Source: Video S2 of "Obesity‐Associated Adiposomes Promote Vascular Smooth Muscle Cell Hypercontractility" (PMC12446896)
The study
The authors ask how obesity, and extracellular vesicles released by fat tissue, affect small arteries and their vascular smooth muscle cells (VSMCs). They use vessels and cells from lean and obese people and from mice, measuring vessel diameter, calcium, membrane potential and reactive oxygen species.

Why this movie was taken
It is part of a comparison of calcium signalling in native VSMCs from lean and obese donors. This cell, labelled "vSMC-Obese", was freshly isolated by enzymes and trituration from adipose arterioles of an obese person; no vesicles were added. It is loaded with Fluo-4 AM, a dye that brightens when intracellular calcium rises. Left: grayscale fluorescence; right: the same view in pseudocolour (colour scale not given). Confocal, 40x water objective, 2 frames per second; printed clock (min:s) runs from 00:01 to 01:33. According to the figure legend, baseline is recorded for 15 s, then acetylcholine (ACh, 5 µM) is applied in calcium-containing solution; the addition is not known to be marked in the frames. No scale bar is stated.

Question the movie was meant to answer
Does intracellular calcium in this cell change before or after ACh is applied, and if so when, where and in what pattern?

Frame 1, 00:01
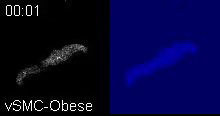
This single arteriolar smooth muscle cell appears to be at rest, with low calcium along its whole length, one second into the baseline and before ACh is due. In the vessel wall, such cells wrap around the lumen and set its diameter: calcium entering through voltage-gated channels, or released from the sarcoplasmic reticulum through IP3 and ryanodine receptors, activates calmodulin and myosin light chain kinase and drives contraction [PMC8607693]. Pumps then return calcium to the store or out of the cell. Brief local ryanodine-receptor sparks can do the opposite in many arteries, opening BK potassium channels and favouring relaxation [PMC6930021].

ACh usually dilates arteries through the endothelium, which is absent here, so the test asks what the muscle cell does by itself. Muscarinic receptors on it, if present, could act through Gq and IP3 to release calcium.

The cell has kept an elongated form with a thicker middle, probably around the nucleus, and narrower, bent ends, so it is not rounded up in hypercontraction. Fluo-4 is brightest in the thick part, dimmer in the thin arm and dimmest at the neck between them, where the cell is probably thinner or partly out of the focal plane; this is not evidence of lower calcium there. Two brighter points in the middle could be local release, dye trapped in organelles or detector noise; one frame cannot separate these, nor give an absolute calcium level.

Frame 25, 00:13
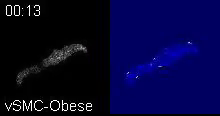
The cell is holding its calcium low and steady through the baseline, with pumps and exchangers apparently keeping pace with any leak or entry, and ACh is not yet due. Fluo-4 in the thick part and both tips stays within about a tenth of its average from 00:01 to 00:13, with no wave, sustained rise or spread from one end. The cell also keeps its length and bent outline, so there is no sign of contraction.

The pinpoint flecks that come and go in the pseudocolour view lie mostly along the cell's margin and have no matching brightening in the grayscale view, so they are more likely edge or processing artefacts than calcium release. Real sparks decay with a half-time near 20 ms in another artery's smooth muscle [PMC3170618], and here neighbouring frames also share signal as if averaged over about 2 s, so this movie cannot exclude sparks or time fast events closely.

The bright point in the middle stays in one place, nearly twice as bright as its surroundings, throughout the baseline. That argues against sparks and favours dye held in a fixed structure.

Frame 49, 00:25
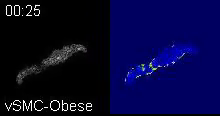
The cell shows no change as ACh falls due at 15 s, then may begin a small, local calcium rise at its neck about 8 s later. By 00:23 a patch has lit up beside the thick middle, and by 00:25 there are two patches, the second further into the thinner arm. Fluo-4 also rises in the grayscale view, to about one and a half times baseline at the neck and nearly as much in the arm, while the thick middle gains less than a tenth, so no wave has spread.

If this is calcium, release from sarcoplasmic reticulum through IP3 or ryanodine receptors, or local entry, could produce it; a link to ACh rests on timing alone.

A small tilt or change of focus is the stronger alternative. The near tip, at the other end of the cell, dims by about a tenth while the neck and arm brighten, and one margin lights up as a line at the same time. The pseudocolour seems to show change relative to the start, so the dim neck would exaggerate any gain. The cell has not clearly shortened.

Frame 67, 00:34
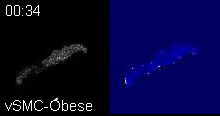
The cell's possible calcium rise at the neck has ended without becoming a wave, so if ACh triggered it, the response was weak, local and brief. The patch further into the thinner arm is gone by 00:26, the one beside the thick middle shrinks and is only a trace at 00:28, and Fluo-4 at the neck is nearly back to baseline by 00:29. That makes about 4 to 6 s in all, far longer than a single spark. Reuptake by SERCA into the store, with extrusion across the membrane, could clear a small local release this quickly.

A tilt or shift of focus explains more of it. The near tip, which dimmed when the neck brightened, recovers as the neck fades, as if the cell had rocked and settled. The line along the margin then breaks up, and the thinner arm sinks to well below its own baseline by 00:34 while the thick middle loses only a few percent, as if the arm were leaving the focal plane. The remaining flecks are at the edges.

The cell keeps its length and bend, so no contraction followed. About 19 s after ACh was due, no sustained or cell-wide rise has appeared.

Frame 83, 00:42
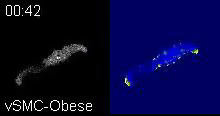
The cell stays quiet until 00:40, then begins a broad calcium rise at about 00:41, some 26 s after ACh was due. By this frame Fluo-4 in the grayscale view is already about one and a half times its 00:40 level in the thick middle and at both tips, and about 1.3 times in the neck and thinner arm. With every part climbing and nothing seen travelling between the ends, this looks like a cell-wide trigger rather than a wave from one site. Entry through membrane channels after depolarisation, or IP3-driven release at many places at once, could produce it; a very fast spread would be hidden, because each image seems to blend about 2 s.

The pseudocolour view shows only the tips clearly and leaves the neck and arm low. That contrast is misleading: the arm had faded to about six-tenths of its baseline by 00:40, probably by slipping out of focus, so it starts this rise from further down. The far tip's lit rim had also crept outward before the rise, which exaggerates it.

The bright central point sits where it did throughout the baseline, which favours dye in a fixed structure over repeated sparks. The cell has not clearly shortened.

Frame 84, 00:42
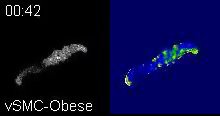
The cell is now in a clear, cell-wide calcium rise, about 27 s after ACh was due. Within another half second Fluo-4 reaches roughly 1.6 to 1.8 times its level just before the rise in the thick middle and both tips, and about 1.5 to 1.6 times in the thinner arm and neck. The pseudocolour patches through the middle and along one side are the parts that cross its display steps first; the arm and neck look low there mainly because they had dimmed beforehand.

No part leads convincingly: the differences between regions are about one frame, with no order from one end to the other. Such synchrony fits a drive that reaches the whole membrane, such as depolarisation opening voltage-gated channels, or IP3 made all along the cell. In gut muscle cells, muscarinic stimulation combines the two, with voltage-gated entry prompting IP3-receptor release at many sites beneath the membrane [PMC2268754]; whether this cell does so is a guess.

A change of focus or light level would also brighten every part together, and no steady reference in the view rules it out. The long delay leaves the link to ACh uncertain, and the cell has not visibly shortened.

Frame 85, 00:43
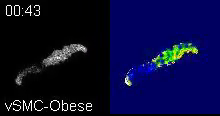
The cell's calcium rise keeps growing along its whole length. In about half a second Fluo-4 in the thick part and near tip climbs from about 1.7 to about twice its level just before the rise, and separate pseudocolour patches merge into an almost continuous signal reaching back toward the neck. The far tip grows in step, to about 1.9 times, and the neck and arm are also up by two-thirds or more in the grayscale view, although they remain low in pseudocolour because they started dim.

The concave side looks ahead of the convex margin toward the near tip in pseudocolour, but such differences are small beside the common rise and do not make a travelling front. Shared depolarisation-driven entry, or IP3 acting throughout the cell, therefore fits better than spread from the near tip. Released or entering calcium may also recruit IP3 or ryanodine receptors on neighbouring sarcoplasmic reticulum faster than SERCA can clear it.

Much of the far tip's strongest signal hugs a rim that had already shifted outward, so its peak is exaggerated, but the tip itself has brightened. The cell keeps its length: contraction may lag, or the rise may be insufficient.

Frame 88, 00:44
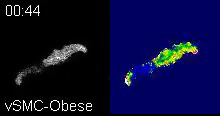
The cell's calcium has roughly doubled its Fluo-4 signal from end to end, about 29 s after ACh was due, and its growth has slowed. The thick part and near tip reach about 2.1 to 2.3 times their level just before the rise, the far tip and neck about 2.1 and the thinner arm nearly 1.9, with little further change in most parts over the last second. Release and entry may be coming into balance with SERCA and extrusion.

The pseudocolour view still seems to stop the rise at the neck. Since it compares each place with the start of the movie, and the neck and arm had dimmed before the rise, it mostly shows that earlier dimming. The grayscale gain in these thin parts gives no evidence for a calcium barrier or a sparse store at the neck.

At the far tip, signal now extends off the rim into the adjoining arm, with a clear grayscale match. This need not be a separate release site, because the arm joining it to the thick part is rising too.

The cell has not visibly shortened.

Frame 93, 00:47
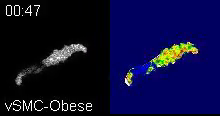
The cell's calcium is climbing again after about two seconds of little change, so the rise comes in two steps. From 00:46 Fluo-4 strengthens across the thick middle and, by 00:47, is about a tenth higher than at 00:44. The end beside the neck gains almost as much, the far tip slightly more, and the neck and thinner arm also rise.

As in the first step, the parts move together, so they probably share a drive, such as a further depolarisation with more entry, or a second round of IP3-driven store release throughout the cell. Local calcium-induced release could add to it. The blending of neighbouring frames hides any quick spread.

A small pseudocolour patch appears at the neck at 00:45, persists and lengthens slightly into the arm. It lies near the 00:23 patch, so a favoured release site is possible, but the whole neck is rising in the grayscale view and thin marginal lines point to some movement. The patch may therefore be only the first part of the dim neck to exceed its starting brightness clearly. The cell has not visibly shortened.

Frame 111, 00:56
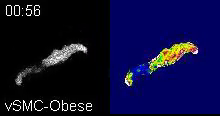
The cell finishes its climb within about a second, then holds raised calcium for the next 8 s, so this is a sustained response rather than a brief spike. Fluo-4 steps up by 00:48 to about 2.3 to 2.5 times baseline in the thick part and both tips, then varies by only a few percent in the thick part until 00:56. Pseudocolour is hottest in the core and along the concave side, but these differences are small, and the tips' brightest points sit on rims where a small movement could exaggerate them.

The neck and thinner arm take part too. Each is more than twice its level just before the rise, although they remain lower in pseudocolour because they faded beforehand. The neck patch flickers within this general gain.

SERCA and extrusion would normally clear a single release, so a plateau this long suggests continuing supply: probably entry through voltage-gated or store-operated channels, or repeated release. This movie cannot separate them. The cell's unchanged outline and steady grain at the higher brightness weaken an imaging cause, but do not exclude a change in light level.

The cell has still not visibly shortened; the rise may be too small, or the cell may be stuck down or damaged by isolation.

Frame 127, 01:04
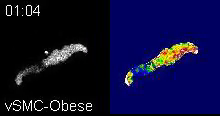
The cell is still holding its calcium high, now about 23 s into the broad rise, so supply is continuing to match removal by SERCA and extrusion. From 00:56 to 01:04 Fluo-4 in the thick part stays within a few percent of the same level in the grayscale view. The hottest pseudocolour patches change place between frames without travelling, which could be repeated local release but is no larger than the flicker.

The main change is in the thin parts. The arm's Fluo-4 climbs slowly, by about a fifth from 00:54 to 01:01, then levels off, while the neck only fluctuates. In pseudocolour this appears as signal reaching further into the neck by 01:00 to 01:01, retreating partly at 01:02, and lying in separate patches at 01:04. Slow diffusion from the thick part or weak local release could do this, but the arm may also simply be returning a little toward the focal plane; a creep over seconds is too slow for a typical regenerative wave. The arm has been raised since the broad rise began, so the far tip is not cut off from the thick part.

The cell keeps its length, so sustained calcium has still produced no visible contraction.

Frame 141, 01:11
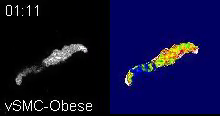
The cell is still holding raised calcium about 30 s into the broad rise, with only a slight dip from a small peak. Fluo-4 is strongest at about 01:05 to 01:07, then falls by about 5 to 8 percent in the thick part and both tips by 01:11, still close to the earlier plateau. In pseudocolour the hottest patches shrink and more of the thick part settles at an intermediate level. Removal by SERCA and extrusion may briefly outpace supply, perhaps because entry is inactivating or the store is running down, but a dip this small could also be movement, and bleaching could add to it.

The neck's signal gathers beside the thick part at 01:05, withdraws from the arm by 01:07, then returns in patches at 01:11. In the grayscale view the neck varies around a level about twice its baseline and the arm eases only slightly, so the patches are fluctuations on a general rise rather than a slow advance. The shifting line along the arm's margin points to small movement as well.

The far tip stays raised, and the cell has not visibly shortened.

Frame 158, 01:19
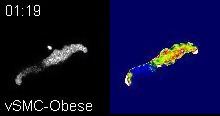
The cell keeps its calcium raised in the thick part, now about 38 s into the broad rise, while the signal in its thin parts begins to fade. Fluo-4 in the thick part and both tips wavers by only a few percent in the grayscale view, so the pseudocolour ups and downs there, with a strong core at 01:14 to 01:15 and an intermediate level by 01:19, are slight. Supply from entry or repeated store release still roughly matches SERCA and extrusion.

The clearer change is at the neck, which loses about a third of its Fluo-4 signal between 01:10 and 01:18, with a partial recovery at 01:14 to 01:15. The arm loses about 15 percent over the same time. Pumps could clear calcium faster in these thin parts, where the membrane and store lie close to all the cytoplasm, or local supply could be failing. But the same parts faded before the broad rise, when the thick part was quiet, so a slow drift out of focus explains the loss at least as well; the line along the arm's margin fits such movement.

The far tip stays raised, and the cell has not visibly shortened.

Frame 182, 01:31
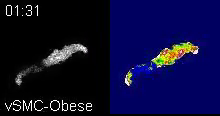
The cell is still holding raised calcium in its thick part about 50 s after the broad rise began, with no return toward baseline as the recording nears its end. Fluo-4 there and at both tips stays at about 2.2 to 2.5 times baseline, with a loss of about 5 percent in the middle that bleaching or a slight easing of supply could explain. Supply still roughly balances SERCA and extrusion.

The neck recovers to nearly 1.9 times baseline at 01:21 and again at 01:25 to 01:26, then falls to about 1.4 by 01:31. In pseudocolour its patch seems to stand apart from the thick part across a low gap from 01:23 to 01:27. Yet the adjoining end of the thick part brightens at nearly the same times, by up to a tenth, so the two seem to share one fluctuation. That weakens the idea of a separate release site and fits either a shared calcium change or a small shift of focus at this part of the cell.

The far tip stays raised while the arm fades further, and the cell has not visibly shortened. The pattern is a delayed, sustained rise that began throughout the cell; without a vehicle control here, timing alone cannot tie it to ACh.

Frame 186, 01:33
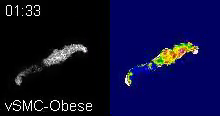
The cell ends the recording with calcium still raised, about 52 s after the broad rise began, so supply is nearly keeping pace with SERCA and extrusion. Fluo-4 remains about 2.2 to 2.5 times baseline in the thick part and both tips, only about 5 percent below the plateau in the middle. The strongest pseudocolour patch near the convex margin eases between 01:31 and 01:33, but by no more than the earlier flicker. The cell has not visibly shortened.

The thin arm has faded to about its starting brightness and the neck to about 1.4 times its own, yet both remain well above their level just before the rise. Their fading may be local calcium removal or continued loss of focus. The neck patch regains a little signal by 01:33, which a recurring release site or movement of the adjoining margin could produce.

Overall, the cell shows no convincing baseline change, a doubtful signal at the neck and arm at 00:23 to 00:28, then a near-synchronous rise along its whole length from about 00:41, completed in two steps by 00:48, that never recovers in the thick part within the movie. The delay could reflect slow ACh arrival, spontaneous activity or calcium loading in a stressed cell. The signal more than doubles, but without a calibration the true calcium change remains unknown.

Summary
In an arteriole, smooth muscle calcium sets vessel diameter: entry through membrane channels and release from the sarcoplasmic reticulum drive contraction, while SERCA and extrusion restore rest. This isolated obese-donor cell keeps calcium low and steady through the 15 s baseline. A small signal at the neck and thin arm, at 00:23 to 00:28, is probably mostly a tilt or focus shift, because the opposite tip dims as they brighten. From about 00:41 Fluo-4 rises along the whole cell almost together, doubles by about 00:44, pauses, and climbs again at 00:46 to 00:48. It then holds at about 2.3 to 2.5 times baseline in the thick part and both tips, losing only about 5 percent in the middle by 01:33. The neck and arm join the rise; they look low in pseudocolour because they had faded beforehand, and they fade again after about 01:10. Such a long plateau suggests continuing entry or repeated release, or impaired removal; the movie cannot separate these. The cell never visibly shortens.

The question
Yes, in part. Calcium shows no convincing change before ACh is due at 00:15. It rises from about 00:41, some 26 s later, in all parts of the cell with no resolved starting point, in two steps, and stays raised to the end at 01:33. The frames at 00:01, 00:42, 00:44, 00:48 and 01:33 show this in the grayscale view, where brightness more than doubles. Each frame seems to average about 2 s, so a fast wave cannot be excluded. Without a marked addition or vehicle control, timing alone cannot establish that ACh caused the rise. The study's lean recording shows a smaller rise, at most about 1.3-fold, near 00:28, but one recording of each cannot show an effect of obesity.

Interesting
The rise is nearly synchronous and of similar size, about 2 to 2.8 times the level just before it, from tip to tip. A shared drive such as depolarisation-driven entry or cell-wide IP3 fits better than a wave from one end. Confidence is moderate: light level or focus could also change all parts together, although image grain argues against raised detector gain. Faster unaveraged imaging with a calcium-insensitive dye and membrane-potential recording would test this.

Store release may not be required. In the study's recording of an obese-donor cell treated with thapsigargin, which blocks SERCA, Fluo-4 still rises about 1.5-fold at 00:44 to 00:46. It falls abruptly in all parts at 01:07 to 01:09, so a common solution or imaging change must be excluded there. Confidence is low, from one cell. Removing external calcium or blocking voltage-gated channels would test whether entry sustains the plateau.

Calcium stays raised without visible shortening; tip-to-tip length stays within about 3 percent. The contractile machinery may be uncoupled, or the cell stuck down or damaged. I am confident that no obvious shortening occurs, but not why. Measuring myosin light chain phosphorylation, then adding high potassium, would test contractility.

